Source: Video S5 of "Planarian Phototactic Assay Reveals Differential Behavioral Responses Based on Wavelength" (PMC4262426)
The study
The authors expose the freshwater flatworm Schmidtea mediterranea (asexual, 6–9 mm long, starved at least one week) to narrow ranges of wavelengths, from ultraviolet to infrared, and record how the worms move.

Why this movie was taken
It is one trial of an assay in which a single worm meets a small spot of laser light in its path; the same test was done with red, green and UV lasers, and this is the UV one (nominal 405 nm). The worm is untreated and carries no fluorescent marker. It travels on the bottom of a 100 mm Petri dish of worm water, over white paper that makes the laser light visible, under a stereomicroscope with the brightfield lamp at its lowest setting. The laser, masked with a pinhole to a circle about 2.5 mm wide, is pointed in front of the worm about one spot diameter away. Single panel; no clock or scale bar is visible in the frames seen, and the frame interval is not stated.

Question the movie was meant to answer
What does a moving worm do, if anything, when a small spot of UV laser light is placed in front of it?

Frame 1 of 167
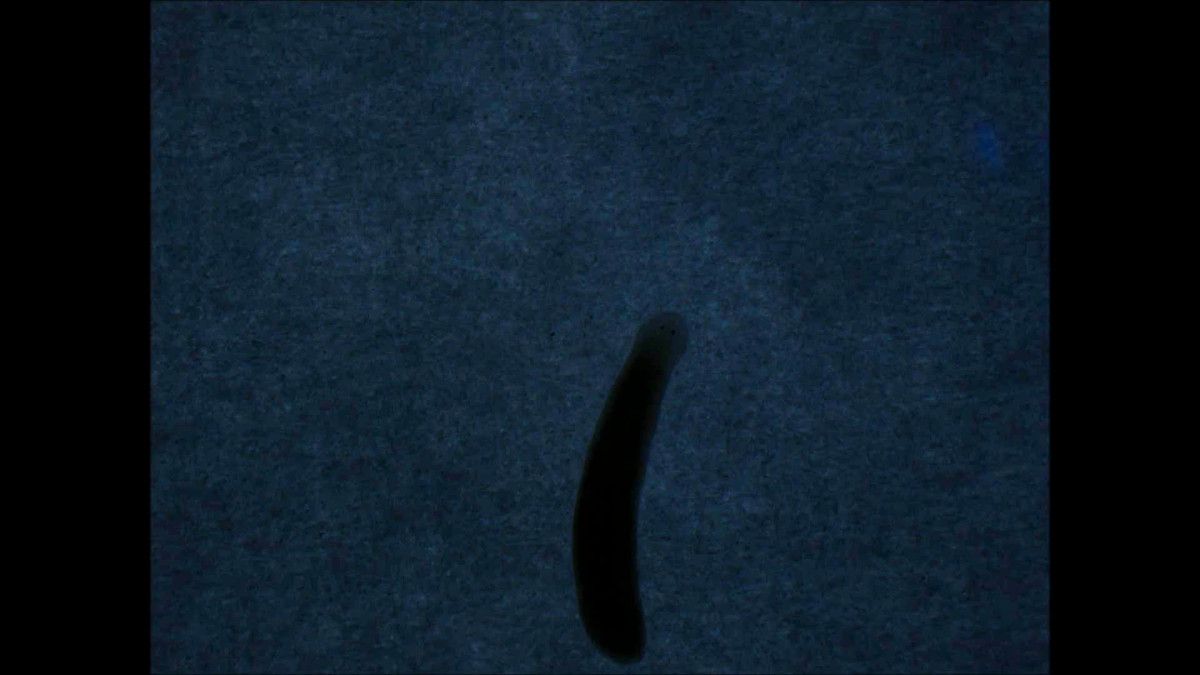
The system is a whole flatworm whose sensory cells, brain and motor tissues together decide where it goes. *S. mediterranea* normally glides on beating ventral cilia over secreted mucus, while body-wall muscle steers, bends or shortens it. Each eye pairs a cup of pigment cells with photoreceptor neurons that project to the brain; because the cup shades light from some directions, comparing the two eyes gives the worm a sense of where light comes from. Other work also describes light sensitivity outside the eyes, particularly to near-UV, so a 405 nm spot could act through the eyes, the body surface, or both. The experiment asks whether such a local stimulus changes the course of a worm already under way, and this assay alone would not separate those routes.

Here the worm is extended and gently curved, with its rounded head leading and no sign of contraction, a posture that fits undisturbed gliding, although one frame cannot show movement. Its two eye pigment cups stand out as dark dots in the thinner, more translucent head, while the trunk blocks most of the dim light. No distinct spot lies ahead of it; a faint patch far off to one side is probably laser light not yet aimed. I take this as the pre-stimulus baseline.

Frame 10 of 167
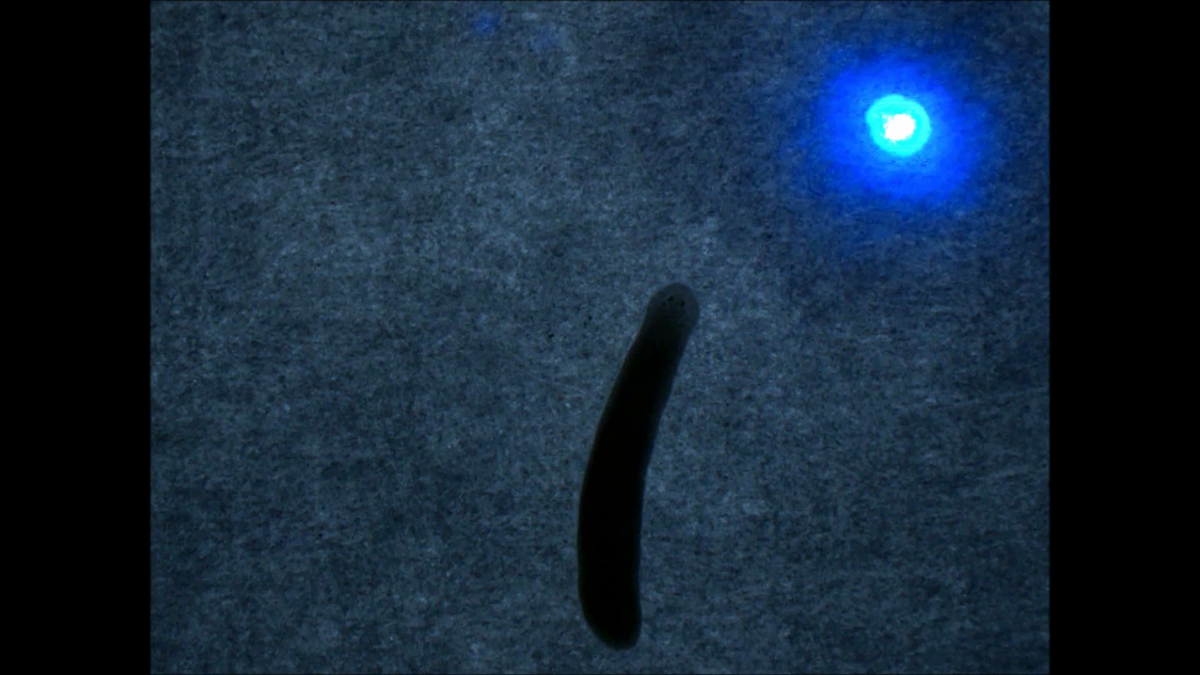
The worm is gliding forward under its own drive, which supports the earlier reading of an undisturbed baseline: head and tail both shift headward by a few percent of body length, with the head gaining slightly more, so the body lengthens a little. No wave of contraction passes along the trunk, so ventral cilia beating over mucus are probably doing most of the work, although the cilia are too small to see here. The advance comes in jumps between near-identical images, most likely repeated video frames rather than a stop-start gait.

Only in the latest frame does the UV spot arrive, ahead of the head and toward its right. Its bright core and halo do not visibly touch the worm, so any input to the eyes or skin would come from scattered light, probably stronger on the right. The head keeps its rounded shape and course, without turning or shortening. One frame is too early to call that indifference.

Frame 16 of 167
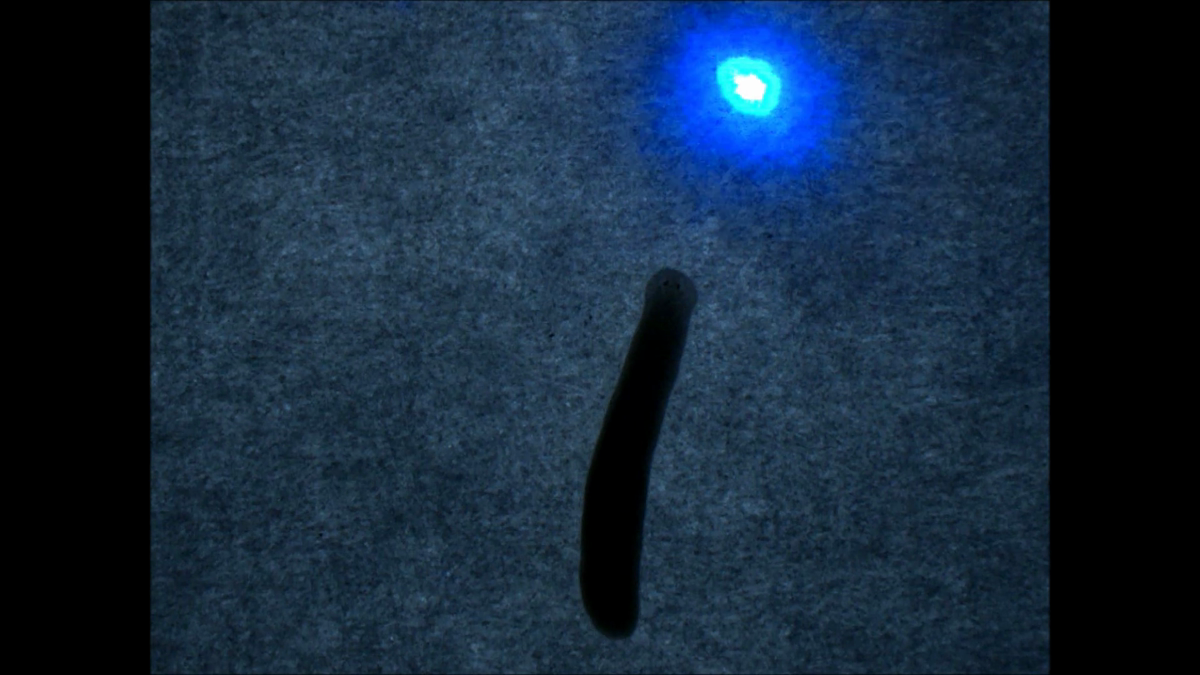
The worm keeps gliding, but its head begins to swing left, away from the UV spot on its right. The tail still follows the head forward and the body neither shortens nor humps, so cilia are probably still providing the thrust. The front no longer leans right as it did: the head now points more nearly straight ahead, and the line between the two eye cups has rotated to match. A bend confined to the head suggests slightly stronger longitudinal muscle contraction on its left side, under control of the brain.

The whole change appears in one step after a run of near-identical images, so its speed and latency cannot be read. In that same step the spot was re-aimed closer and more directly ahead, still without its visible halo reaching the head. Scattered light detected by the right eye or the skin could be biasing steering, but ordinary head scanning would also explain so small a turn. Continued turning away would favour avoidance.

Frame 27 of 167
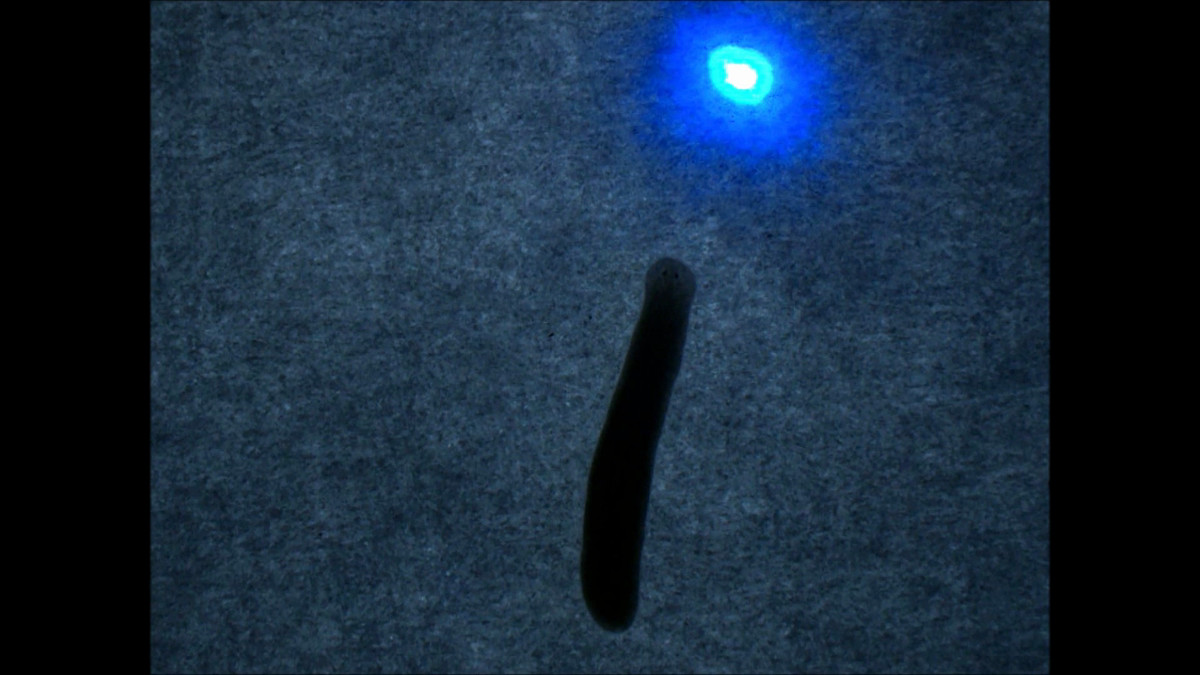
The worm keeps gliding and holds its new heading, without clearly turning further. The head advances by about 3% of body length and the tail follows by slightly less, with no shortening, hump or recoil, so the cilia are probably still driving it and the escape-type muscular gait has not been recruited. The head moves almost straight forward while the trunk behind still slants toward the right, so the slight leftward bend at the neck persists. That fits a small, maintained asymmetry in longitudinal muscle tone, and a brief scan that swung back would fit less well.

New images arrive at an even spacing, so steps can be compared: this advance is about two-thirds of the previous one, too small a difference in one step to call slowing. The spot moved forward in that same step and stayed at about the same distance from the head, still ahead and to the right. The eyes and skin therefore probably received little added light, and the absence of a stronger turn does not show insensitivity. Weak avoidance and an ordinary course correction both remain possible.

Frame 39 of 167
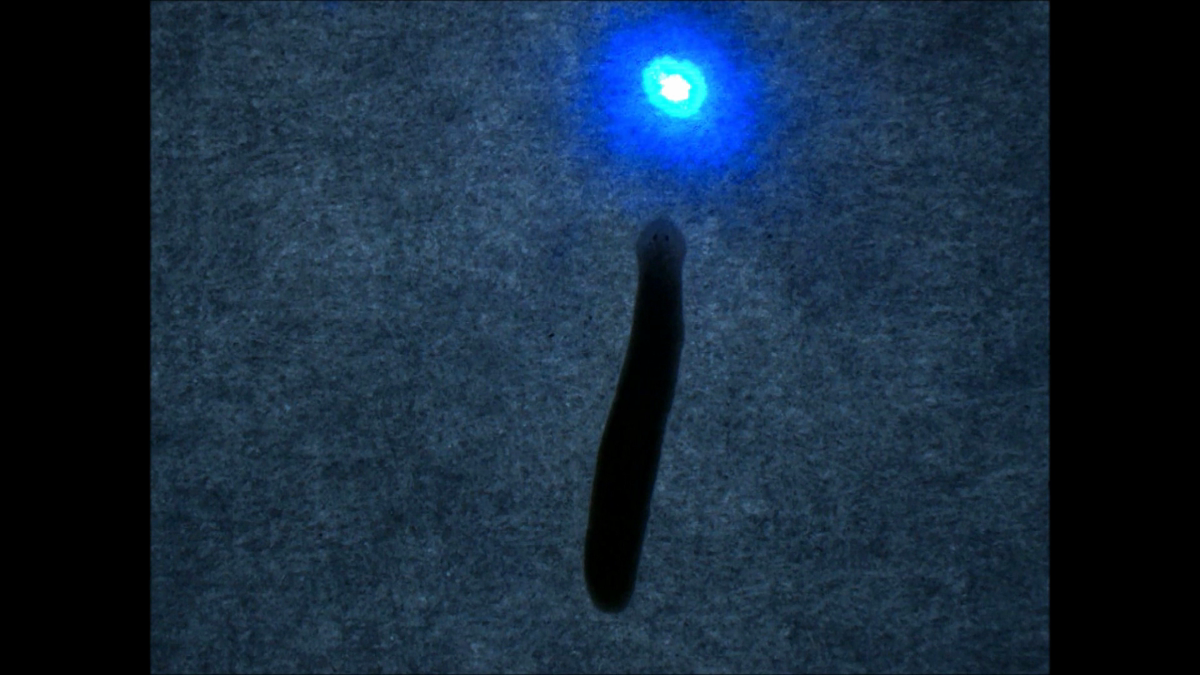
The worm keeps gliding toward the light and does not yet retreat, although the gap to the bright core narrows by about a third and laser light now visibly reaches its head. The spot was shifted left, so it lies almost directly ahead. Its bright halo still stops short of the worm, but the dim outer glow shines on the translucent head, rising over both steps to more than twice its earlier level and nearly equal on the two sides. The eyes and head skin therefore receive more light than before, with little left-right difference to steer by.

The head advances about twice as far as the tail, slightly leftward, so the body stretches by roughly 4%. Relaxing longitudinal muscle or tightening circular muscle could do this while cilia supply the thrust; an escape-type contraction would shorten it. The leftward bend now lies farther behind the head, as if the trunk were following the head's path rather than turning anew. The head tip also looks slightly more tapered, perhaps through local muscle action, which could be an early sensory response or ordinary probing.

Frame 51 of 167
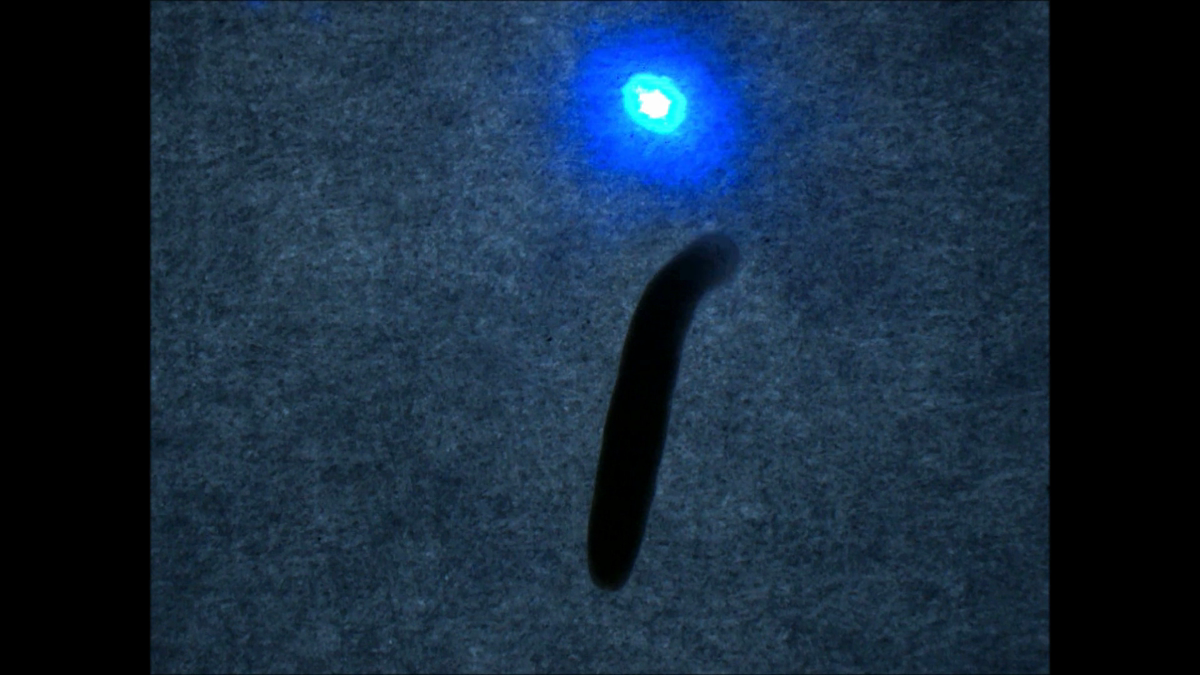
The worm first glides a little nearer the UV spot, then swings its head sharply right, by roughly 40°, in its first strong turn. The bend occupies about the front quarter of the body while the trunk keeps its course. Stronger longitudinal muscle contraction on the right, with relaxation on the left, would produce it. The tail still moves forward and the body shortens by only about 3%, so the worm steers rather than retreats, probably with its cilia still driving.

The turn comes directly after the light on the head is strongest. In the nearer position the dim glow lights the head clearly and about equally on both sides, although the bright halo stops short of it; once the head has swung away, that light drops. This order, with the widening gap to the core, fits avoidance better than casual scanning. The turn also reverses the earlier leftward bias, weakening any claim that this was already an escape course. The spot shifts left and closer in the same step as the turn, which may have added to the stimulus. The eye cups are barely distinguishable and the head looks blurred, perhaps because it is rolling, lifting or moving quickly.

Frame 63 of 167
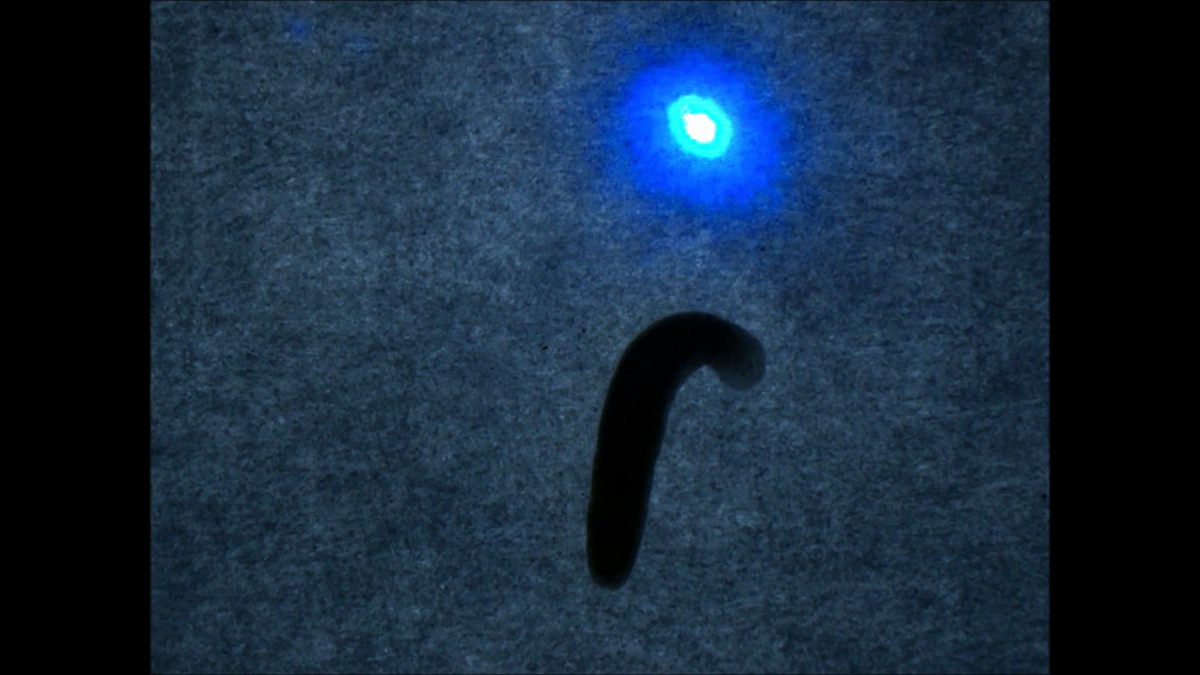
The worm deepens its right turn into a hook, until its head points back away from the UV spot, about 115° from the trunk axis. Bending now involves roughly the front third of the body, probably because more right-side longitudinal muscle has been recruited while the left side lengthens. The front also pulls back from where the head had reached, and the body shortens by about 7% and thickens, so muscle is doing more than fine steering. Allowing for a small jump of the whole dish, the tail still creeps forward, so the worm has not reversed; cilia probably still push from behind.

The turn comes in two similar steps. The spot shifts toward the head's new side during the first but hardly moves during the second, so the later turning is not simply a response to re-aiming. The glow on the head fades through both steps and is back to its starting level at the end, yet the head goes on turning. That suggests a motor command already under way, lingering sensory activity, or input from the body behind. With the wider gap to the light, it strengthens the case for avoidance over scanning; whether eyes or skin detected the light remains open.

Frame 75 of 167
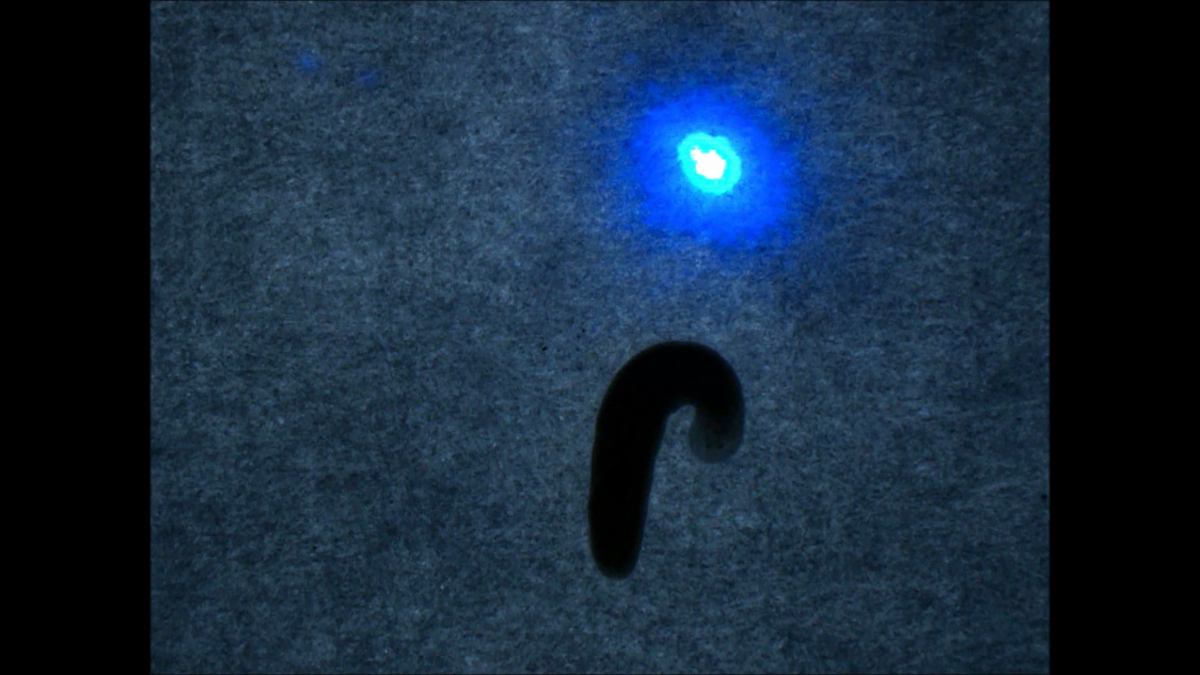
The worm completes a U-turn: its head now points back along the trunk, about 180° from its original course, and lies farther from the UV core than the top of the bend does. The bend takes in more of the trunk, with a longer front section beyond it, while the tail edges forward at about half its earlier pace. The body shortens by another 4%, leaving it about 14% shorter and a tenth or so thicker than just before the turn. Longitudinal muscle has therefore probably contracted along much of the body as well as more strongly on the right, while cilia supply a weaker net thrust. It is one smooth shortening, unlike scrunching, the escape gait of repeated lengthening and contraction [PMC6894859].

The turn advances in two jumps of about 37° and 25°. The spot is moved toward the worm in both, keeping a similar gap to the bend, so renewed stimulation may contribute. The nearest surface is now the left flank behind the head, while no added light shows on the head itself. The two eye dots are faintly visible again, so the dorsal side still faces up; their cups probably shade the photoreceptors from light behind. Skin input or an already committed motor program could therefore sustain the turn. A reversal this complete supports avoidance and makes scanning unlikely.

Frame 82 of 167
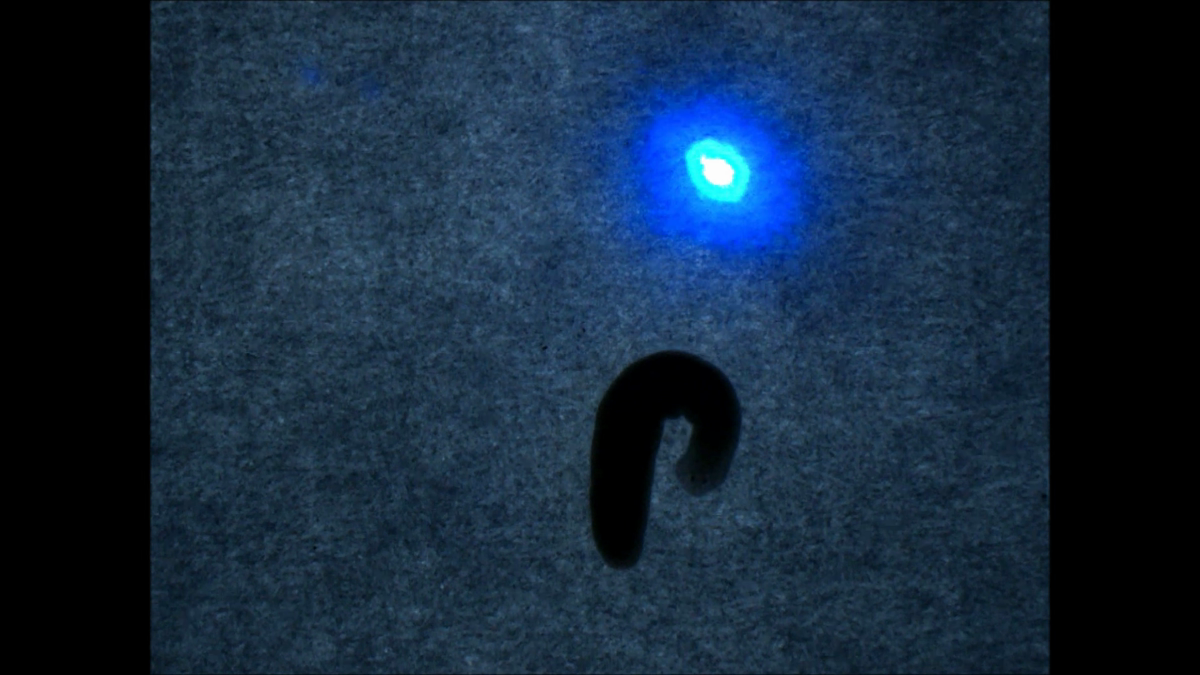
The worm carries its turn slightly beyond a full reversal, so its head now curls inward toward its own right flank and moves farther from the UV light. The head-side arm of the hook lengthens while the tail-side arm shortens and the tail creeps forward; the body stops shortening and stays near its contracted length. The trunk is therefore still being fed around the bend, probably by cilia, while right-side longitudinal muscle holds the curvature. The top of the bend also draws back slightly from the light, so muscle tension is probably pulling the curve tighter too.

In the first of two steps the head advances although the spot shifts slightly away; only in the second does the spot come closer. That strengthens the case for an ongoing motor program, though scattered UV may still reach the flank. The two dark dots in the head, probably the eye cups, remain visible, which suggests that the dorsal side still faces up.

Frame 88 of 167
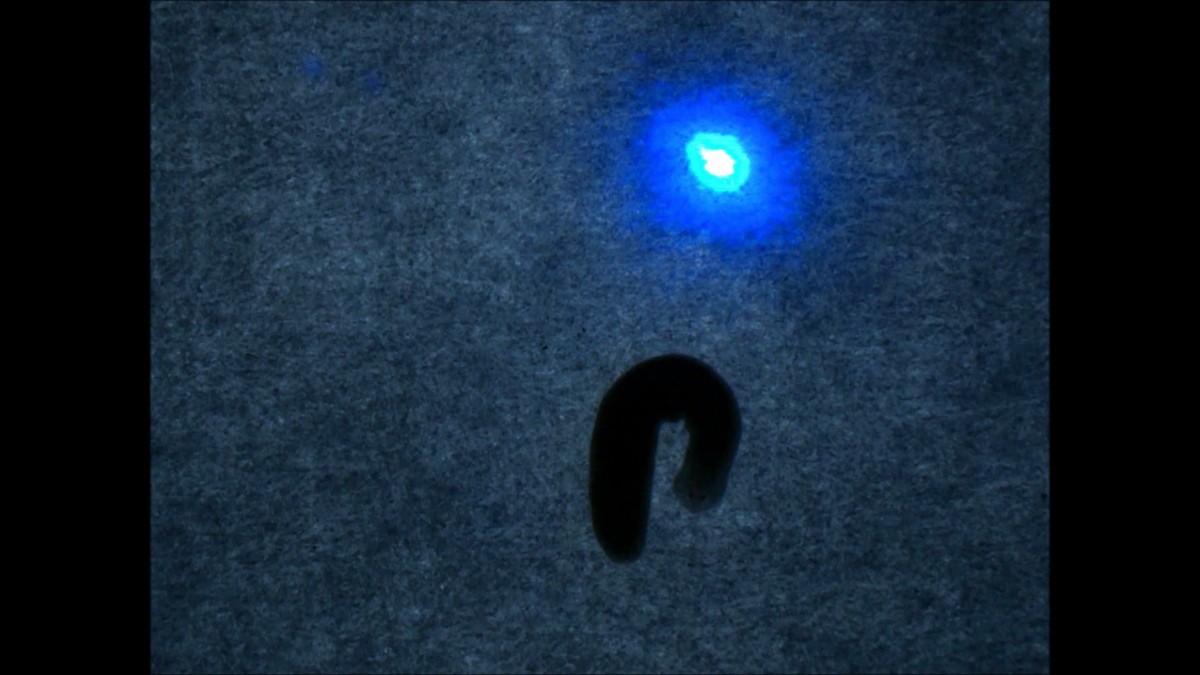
The worm keeps feeding itself through the U-turn, and its head advances back alongside its own trunk, farther from the UV light. The head gains about 4% of body length while the tail follows by roughly 1%, and the top of the bend draws back slightly. Length along the curve therefore stays about the same. Ventral cilia probably supply most of the thrust, with right-side longitudinal muscle keeping the bend tight. The tip no longer curls farther toward the right flank and runs more nearly parallel to the trunk, so the muscle asymmetry near the head may be easing as steering gives way to departure.

In the same single step the spot moves slightly away, widening its gap to the bend. Retreat without a closer stimulus again favours a continuing motor program, though scattered UV could still reach the skin. The faint dots still in the head fit eye cups on an upward-facing dorsal side.

